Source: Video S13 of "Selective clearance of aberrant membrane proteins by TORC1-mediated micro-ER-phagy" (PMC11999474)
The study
The authors express the model misfolded ER membrane protein Deg1-Vma12-GFP in yeast strains lacking quality-control or autophagy genes, and image living cells before and 30 min after adding rapamycin, which mimics nutritional stress.

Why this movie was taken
If the number is right, it shows an atg1Δ cell (no core macro-autophagy, ERAD ligase Doa10 intact), used as a comparison strain. Whether rapamycin is present is not certain; probably not. Green is Deg1-Vma12-GFP; magenta is most likely FM4-64, which stains the membrane of the vacuole (yeast lysosome). One cell is shown in a single merged panel, from time-lapse 3D confocal microscopy. Comparable two-laser videos last 90 s with z stacks every 5 s; no clock is printed. Scale bar 2 µm. The yellow asterisk is not explained.

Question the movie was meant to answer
How do the vacuolar membrane and the GFP-tagged protein behave over time, and does their arrangement change?

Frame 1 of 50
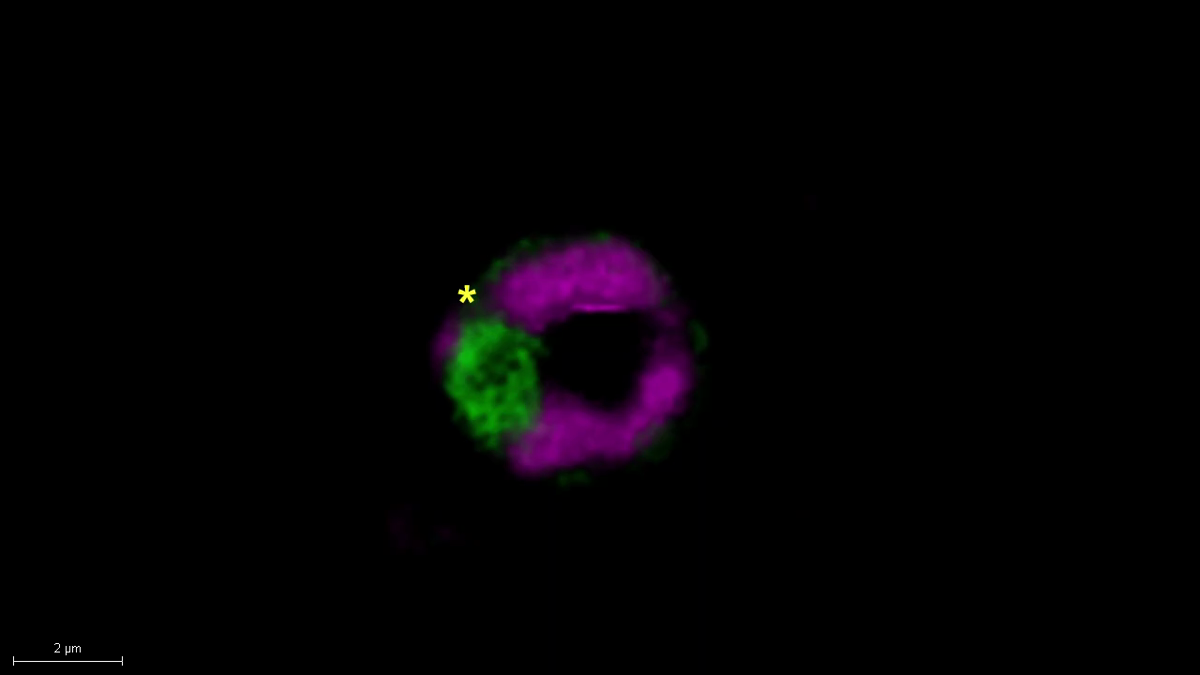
This is a single budding yeast cell clearing, or failing to clear, a misfolded membrane protein. Deg1-Vma12-GFP sits in the ER membrane, and in yeast this membrane is mostly the nuclear envelope plus a cortical network under the plasma membrane. From other work, the ligase Doa10 recognises the Deg1 degron and ubiquitinates the protein, then Cdc48 extracts it for the proteasome. The vacuole offers a second route: ER can arrive in autophagosomes, which require Atg1, or be taken up directly by the vacuolar membrane (microautophagy). If this is the atg1Δ strain, macro-autophagy is blocked, but stress-induced ER whorls can still enter the vacuole without Atg1 (PMC4163648), so the movie can ask whether the vacuole still engages the GFP-bearing ER.

At the start the two compartments are touching but distinct. The reporter is concentrated in a mottled body about 2 µm across, most likely the nuclear envelope seen partly face-on, and faint patches at the cell edge fit cortical ER. The probable FM4-64 signal forms broad arcs around a dark, GFP-free space, probably vacuolar membrane around an unstained lumen. The nucleus seems to fill a gap between the arcs, but the reporter is drawn over what lies behind it. A rotating view of this cell at this time, with the reporter hidden, shows FM4-64 signal continuing around the nucleus's outer face, and no membrane resolved between nucleus and dark space. The nucleus may therefore sit in a cup or ring of vacuolar membrane; a single moment cannot show uptake.

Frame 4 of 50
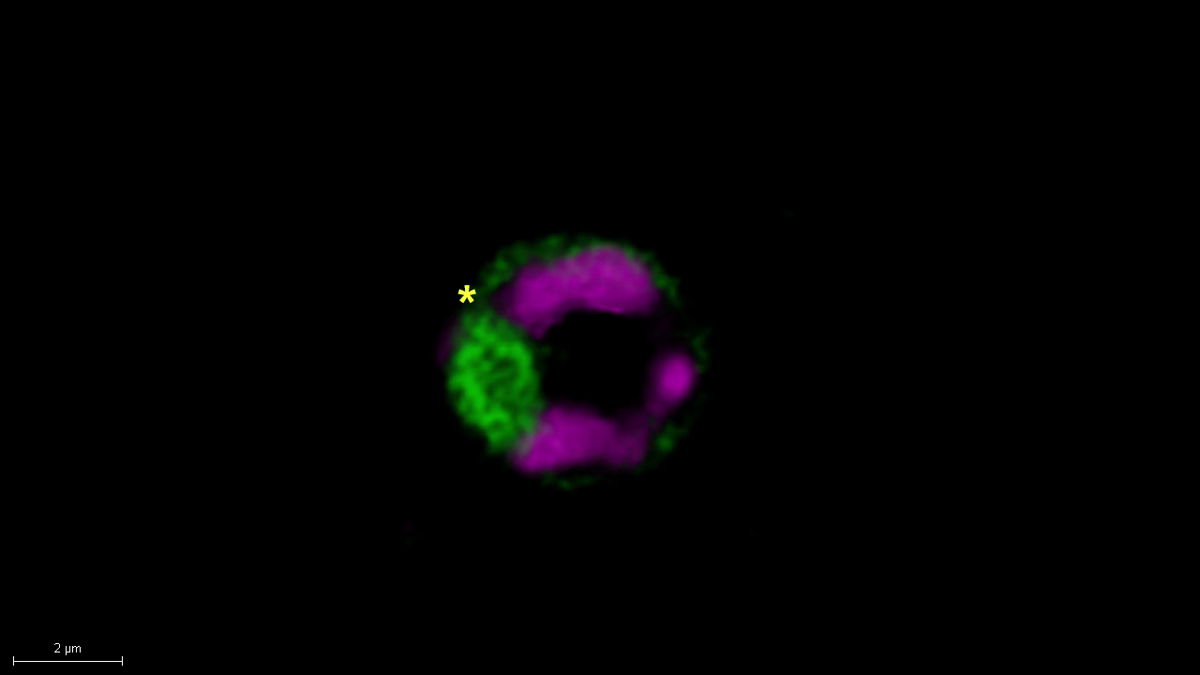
The vacuolar and ER membranes keep their arrangement over one 5 s step between z stacks, while both labels change around the cell edge. The Deg1-Vma12-GFP patches there roughly double in signal and join into a nearly continuous, beaded rim outside the vacuolar signal, which strengthens the cortical ER reading. ER tubules do slide and reconnect within seconds, but a gain all around the cell at once is too fast for new synthesis; a small shift in focus or sampled depth probably explains much of it.

The probable FM4-64 arcs narrow, and opposite the nucleus the membrane thins, leaving a compact bright spot near the cortex. Brighter ER drawn over the arcs accounts for only part of this, since the thinning remains in a view of the cell with the reporter hidden. The spot could be a vacuolar fold or small lobe, or an endosome next to the vacuole. The nuclear ER stays between the arcs with its mottling rearranged. A barely detectable wisp of GFP reaches from it into the edge of the presumed lumen, which is otherwise GFP-free, so contact continues without clear uptake.

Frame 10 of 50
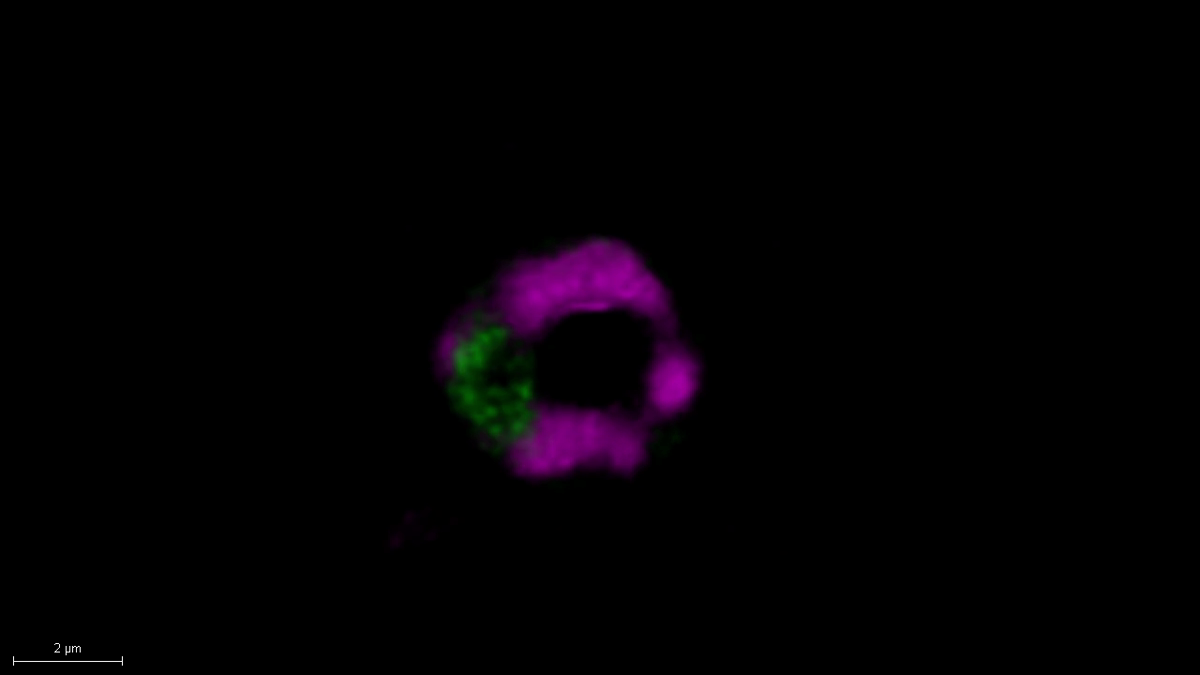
The reporter-bearing ER and the vacuole keep their contact, and nothing here shows the vacuole taking up the ER. Deg1-Vma12-GFP first outlines the nucleus as a thick ring with a dimmer centre, supporting the nuclear-envelope reading. It then loses about three-quarters of its signal in one 5 s step, leaving a patchy nuclear envelope and almost no cortical ER. Proteasomal degradation through Doa10 typically takes minutes, so simultaneous loss from both ER domains this fast does not fit real clearance. Vacuolar delivery is also unsupported: GFP often resists vacuolar proteases, yet the presumed lumen stays dark, whereas in another cell of this study GFP visibly fills it.

Meanwhile the probable FM4-64 arcs broaden and nearly join the spot opposite the nucleus, and a faint crescent beside the nucleus's outer face becomes clearer. Opposite changes in the two labels suggest altered sampling depth or detection, helped by the dimmer reporter covering less of the membrane behind it. The crescent lies where vacuolar signal was already continuous around the nucleus at the start, so its brightening is not evidence of new engulfment.

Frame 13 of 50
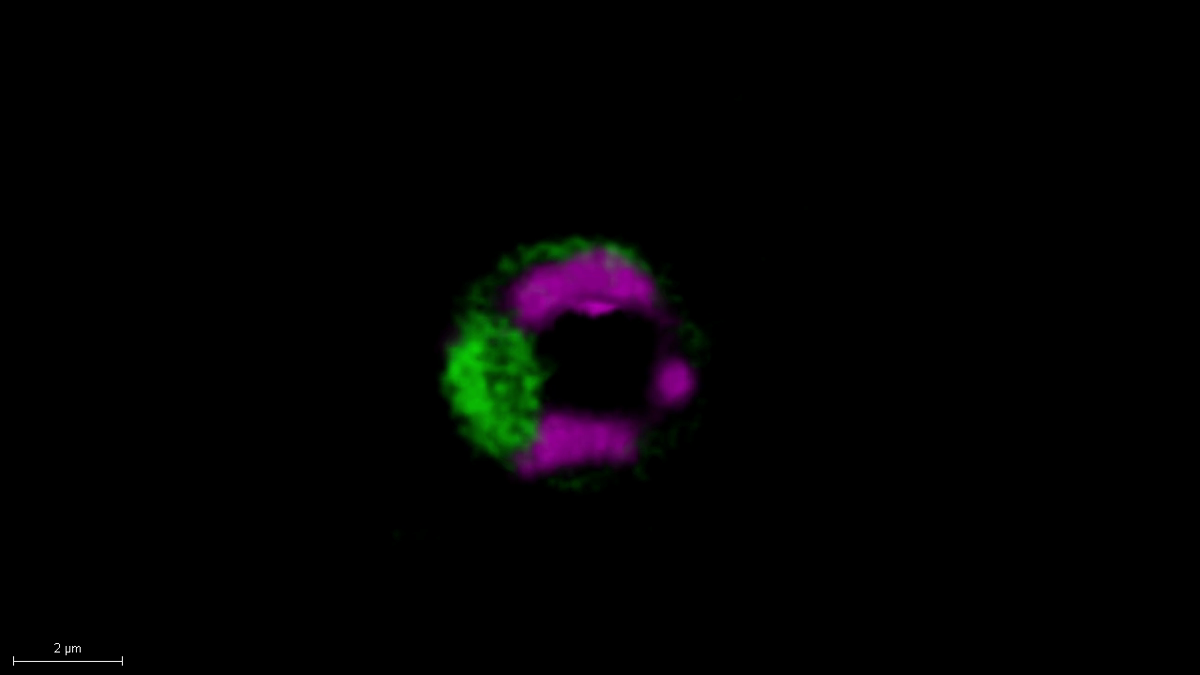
The Deg1-Vma12-GFP pool was still there. The reporter returns to both the nuclear envelope and the cortical ER, brightest where the nucleus lies against the cell edge and the two ER domains probably overlap. New synthesis, folding and GFP maturation would take minutes, so recovery at both sites within 5 s argues strongly that the earlier dimming was not degradation. The probable FM4-64 signal shrinks as GFP rises, again pointing to altered sampling or detection. The crescent beside the nucleus nearly vanishes, but the bright reporter can hide membrane behind it, so this does not show that vacuolar membrane left the nucleus's outer face.

The vacuole and nucleus keep their broad contact. The nuclear ER now has a faint, small bulge toward the presumed lumen, and the vacuolar membrane a small inward point elsewhere. The bulge could be an early step of nuclear microautophagy, although in other work that process needs core autophagy genes (PMC3386919) and so would be unexpected in an atg1Δ cell. With no visible vacuolar membrane around it and no GFP free in the lumen, it may equally be noise; uptake would require it to persist and deepen.

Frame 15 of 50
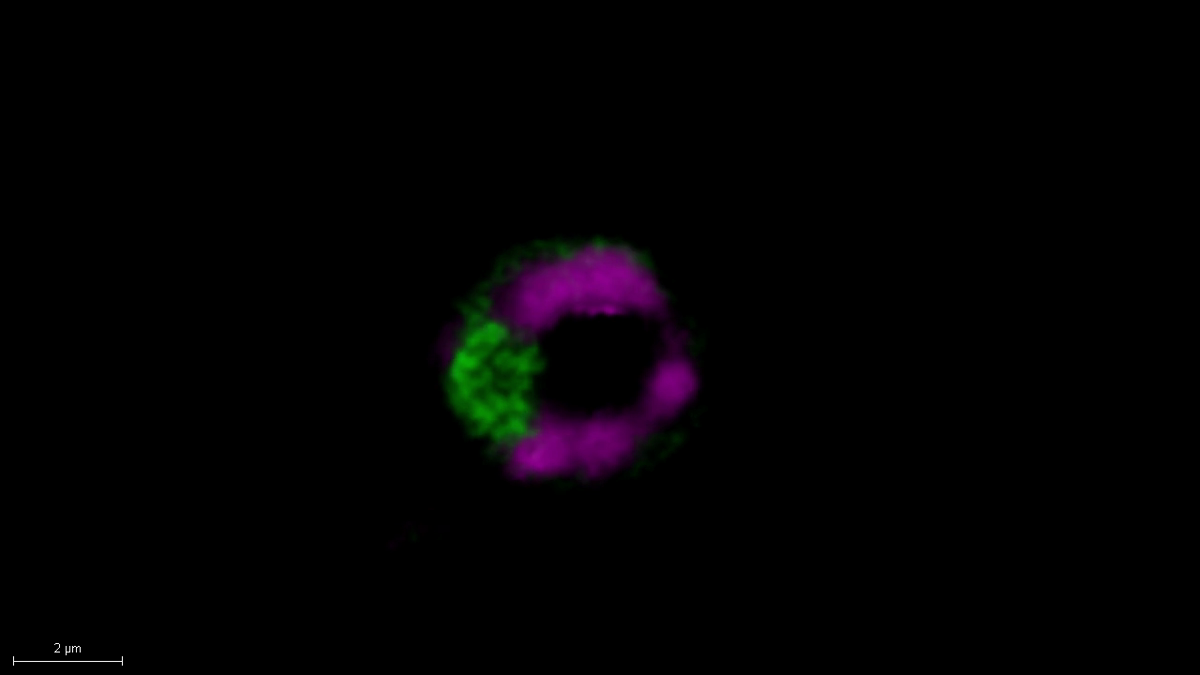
The vacuole still holds the nucleus against one side without taking up its ER. The small nuclear-envelope bulge has not deepened into the presumed lumen: it is now blunt and closer to one vacuolar arc, and the lumen remains free of GFP. That weakens the microautophagy reading and favours noise or slight envelope movement. The inward point on the vacuolar membrane has also flattened.

A shallow notch appears midway along the vacuolar arc beside the nucleus, which may be a fold or a boundary between two lobes. As the probable FM4-64 signal broadens, a faint band connects the spot opposite the nucleus to this arc. The spot is therefore probably a fold or bulge of the same vacuole rather than a separate endosome, although blur could bridge two neighbours. The ring looks open only at the nucleus, where the reporter can hide membrane lying behind it.

Deg1-Vma12-GFP dims again, repeating the earlier inverse fluctuation, so clearance is not supported. The faint crescent outside the nucleus is clearer again at the same site, as expected if membrane there is only masked when the reporter is bright; it is no sign of fresh engulfment.

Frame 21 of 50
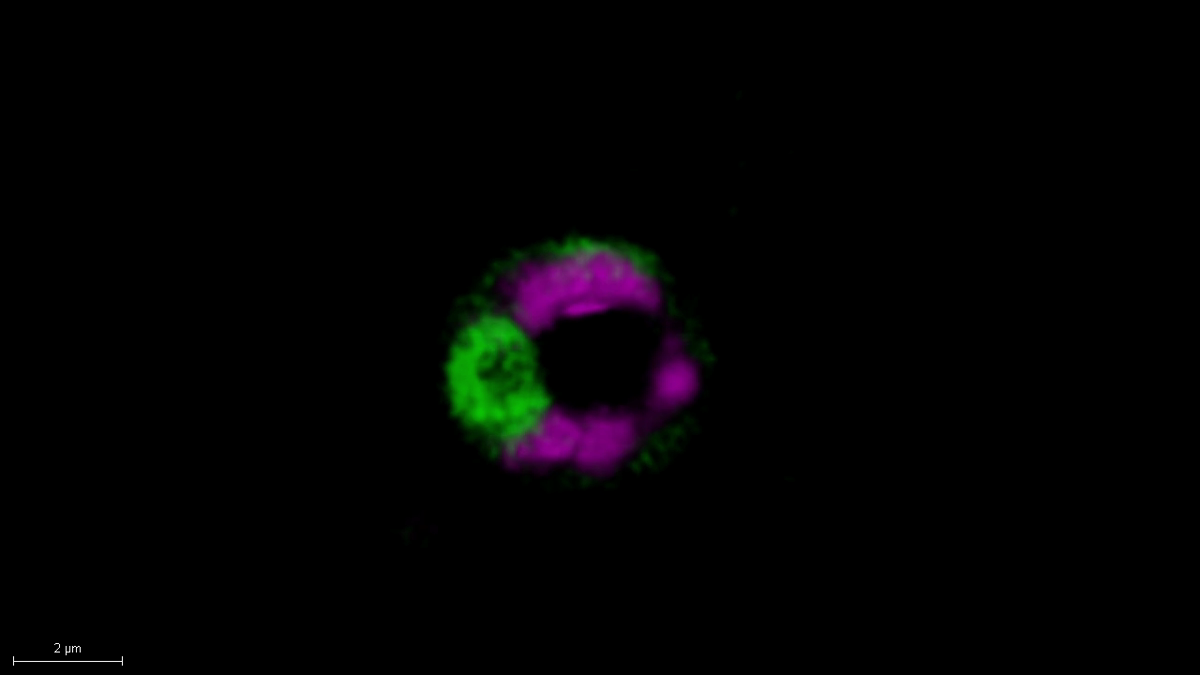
The ER and vacuole remain pressed together, and the nuclear envelope is not being drawn into the vacuole. Its small bulge toward the presumed lumen has gone, leaving a smooth nuclear outline, so the microautophagy reading loses its main support. Deg1-Vma12-GFP brightens again in the nuclear envelope, now a ring around a dimmer nucleoplasm, and in cortical ER, still too fast for new synthesis. The main vacuolar arcs stay bright this time, so the two labels do not always vary inversely as I suggested.

The vacuolar membrane beside the nucleus briefly parts into two lobes, which then meet at a faint seam. Vacuole fission and refusion normally take longer, so this is probably a shifting fold or two abutting lobes. On the opposite arc, a bright streak facing the lumen has persisted and thickened. Stacked or edge-on membrane could cause it, as could rendering; it carries no visible GFP, so it gives no evidence of ER uptake.

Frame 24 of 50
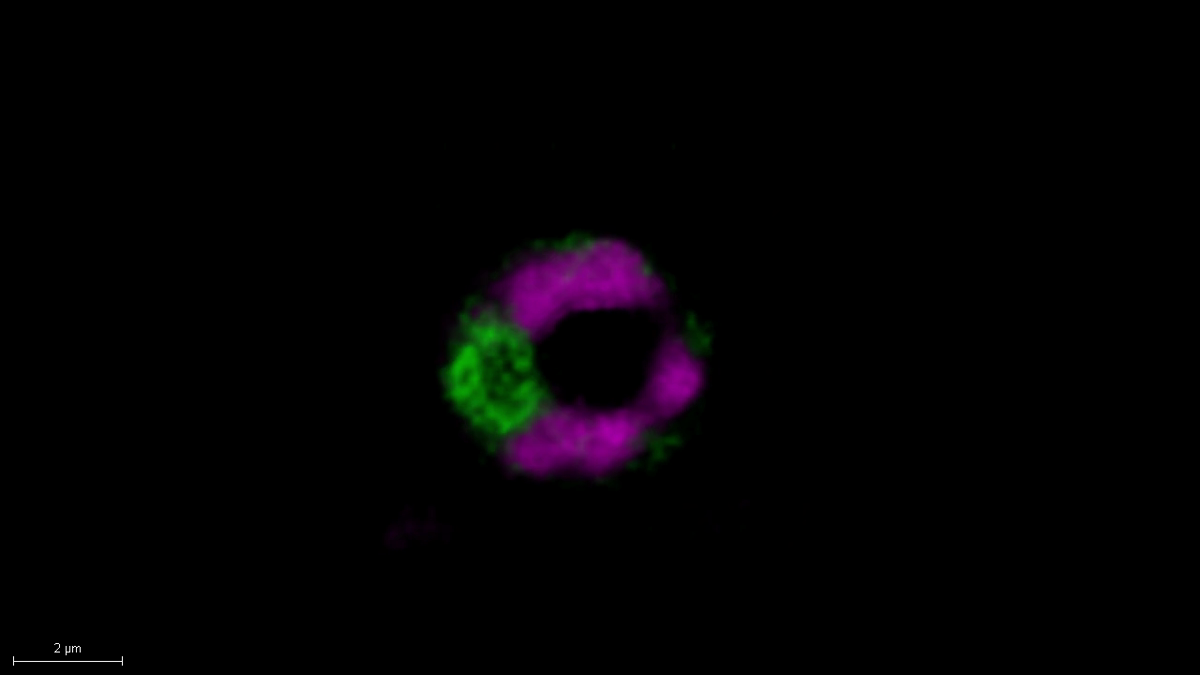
The vacuole behaves as one continuous compartment, still pressed against the nucleus without taking up its ER. The seam between the two apparent lobes has filled in, and the spot opposite the nucleus now joins that arc through a broader bridge. This favours a fold of one vacuole over fission and refusion. The arcs are about 1 µm thick, far more than a single membrane, so they probably show curved membrane seen through depth, or packed lobes.

The bright streak facing the lumen is not resolved here, so it is either intermittent or a membrane edge near the limit of what can be detected.

Deg1-Vma12-GFP dims across the nuclear envelope and breaks into patches at the cortex, as in earlier reversible fluctuations, so clearance is not supported. A small ring-like patch remains on the nucleus's outer face, where the nuclear envelope and cortical ER probably overlap. It may be an ER loop or noise; it lies away from the lumen, which stays GFP-free.

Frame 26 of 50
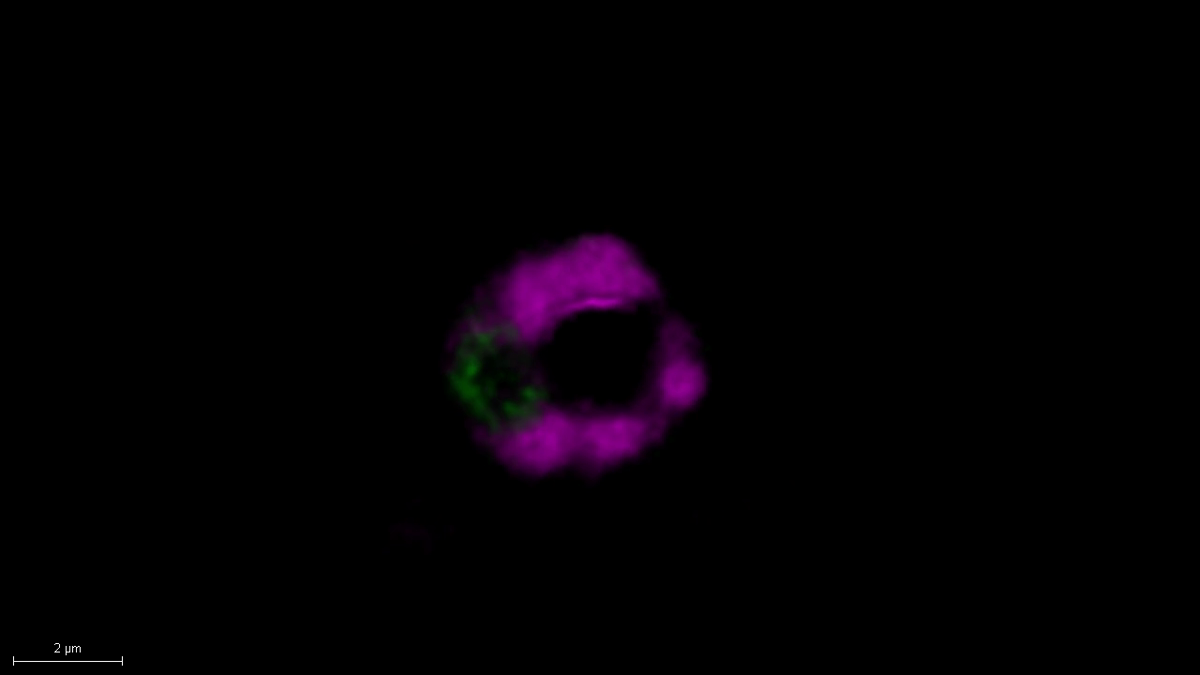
The vacuole keeps the nucleus against its side, and still shows no sign of taking up its ER. Deg1-Vma12-GFP falls by about four-fifths in one 5 s step to its dimmest so far: cortical ER disappears, and the nuclear envelope is reduced to fragments on its outer face and beside one vacuolar arc. Earlier dips reversed, and the presumed lumen remains GFP-free, so a detection or sampling change is more likely than degradation; recovery would confirm that.

The arc beside the nucleus again pinches into two lobes at the earlier seam. Recurrence at one site favours a standing fold or two abutting lobes over repeated fission and fusion. The lumen-facing streak also returns at its old site on the opposite arc: it may be a stable membrane edge or fold that is only intermittently resolved, though rendering could still produce it.

Faint probable FM4-64 signal now borders parts of the nucleus, including its lumen-facing side. Dimming of the reporter probably uncovers it. On the outer face it fits vacuolar membrane already present around the nucleus at the start; toward the lumen it could be thin membrane at the contact or blur, and it does not establish wrapping as an event.

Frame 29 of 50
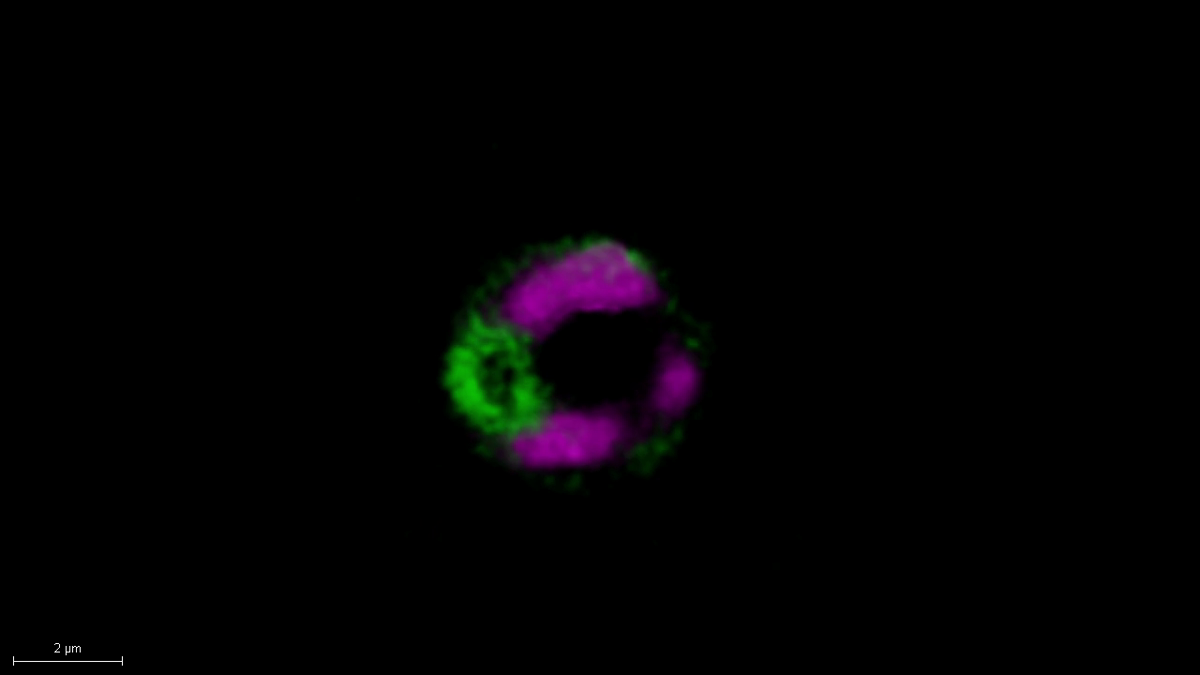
The misfolded reporter was still in the ER: Deg1-Vma12-GFP returns strongly to the nuclear envelope, again a thick ring around a dimmer nucleoplasm, and in patches to the cortical ER. Recovery in both domains within one 5 s step supports the earlier conclusion that the deep dip came from detection or sampling rather than Doa10-dependent degradation.

The vacuole still presses against the nucleus, but the arc beside it now looks like one shorter lobe, its seam gone and its far end faded. Fusion could remove a seam, but the other arcs narrow too, so a fold lost from view is more likely. The faint probable FM4-64 border around the nucleus also disappears, but the bright reporter can cover it, so this neither supports nor weakens the idea of membrane partly surrounding the nucleus.

Some GFP now overlaps the outer part of the opposite arc, probably cortical ER lying above or below the vacuole. The nuclear envelope has a small point toward the lumen near the shorter arc, close to the earlier bulge, but the lumen remains GFP-free, so uptake is still not shown.

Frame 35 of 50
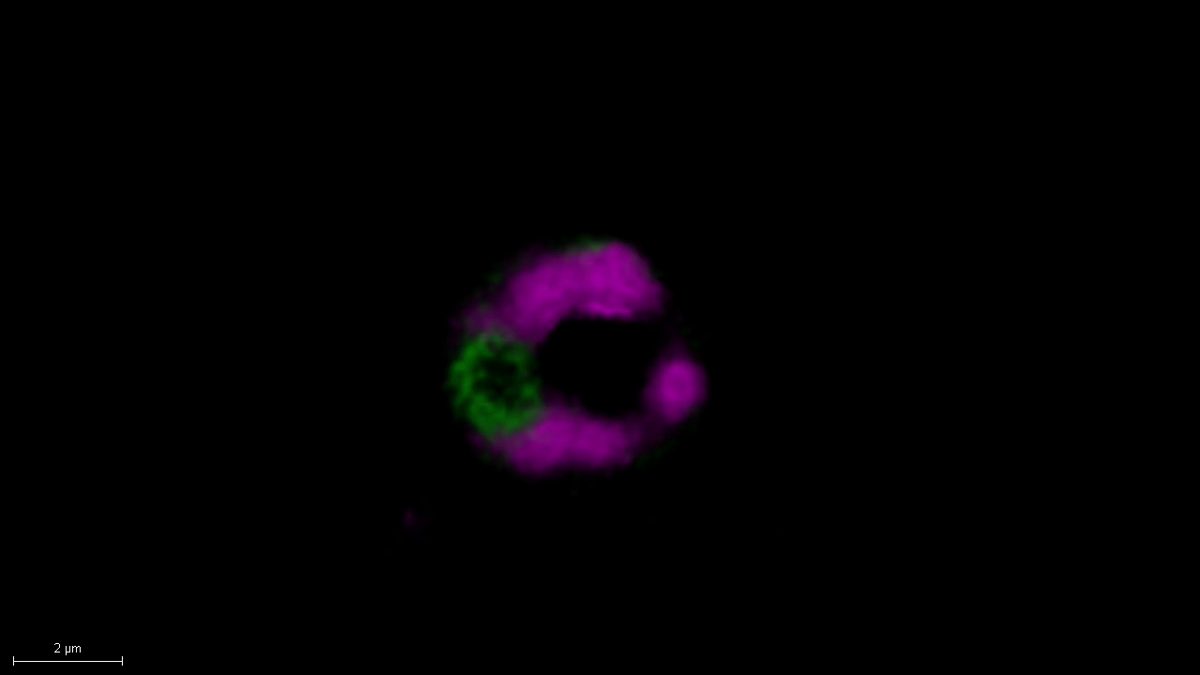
The nucleus and vacuole remain in contact, and the nuclear envelope has not advanced into the vacuole. Its small point toward the lumen is gone, leaving a rounder ring of Deg1-Vma12-GFP around a dim nucleoplasm. A second bulge that failed to persist argues further against an uptake site here. The reporter fades in the envelope and almost vanishes from cortical ER, but the lumen stays GFP-free and earlier dips reversed, so clearance is still not shown.

The probable FM4-64 arcs broaden again, and the arc beside the nucleus regains its length, so its shortening was not lasting membrane loss. The spot opposite the nucleus rounds up to nearly 1 µm, with a slightly dimmer centre. That reopens the possibility I had played down, a small separate vacuole lobe or late endosome, although a faint bridge still links it to the arc. The lumen-facing streak sharpens at its old site, supporting a standing fold or membrane edge.

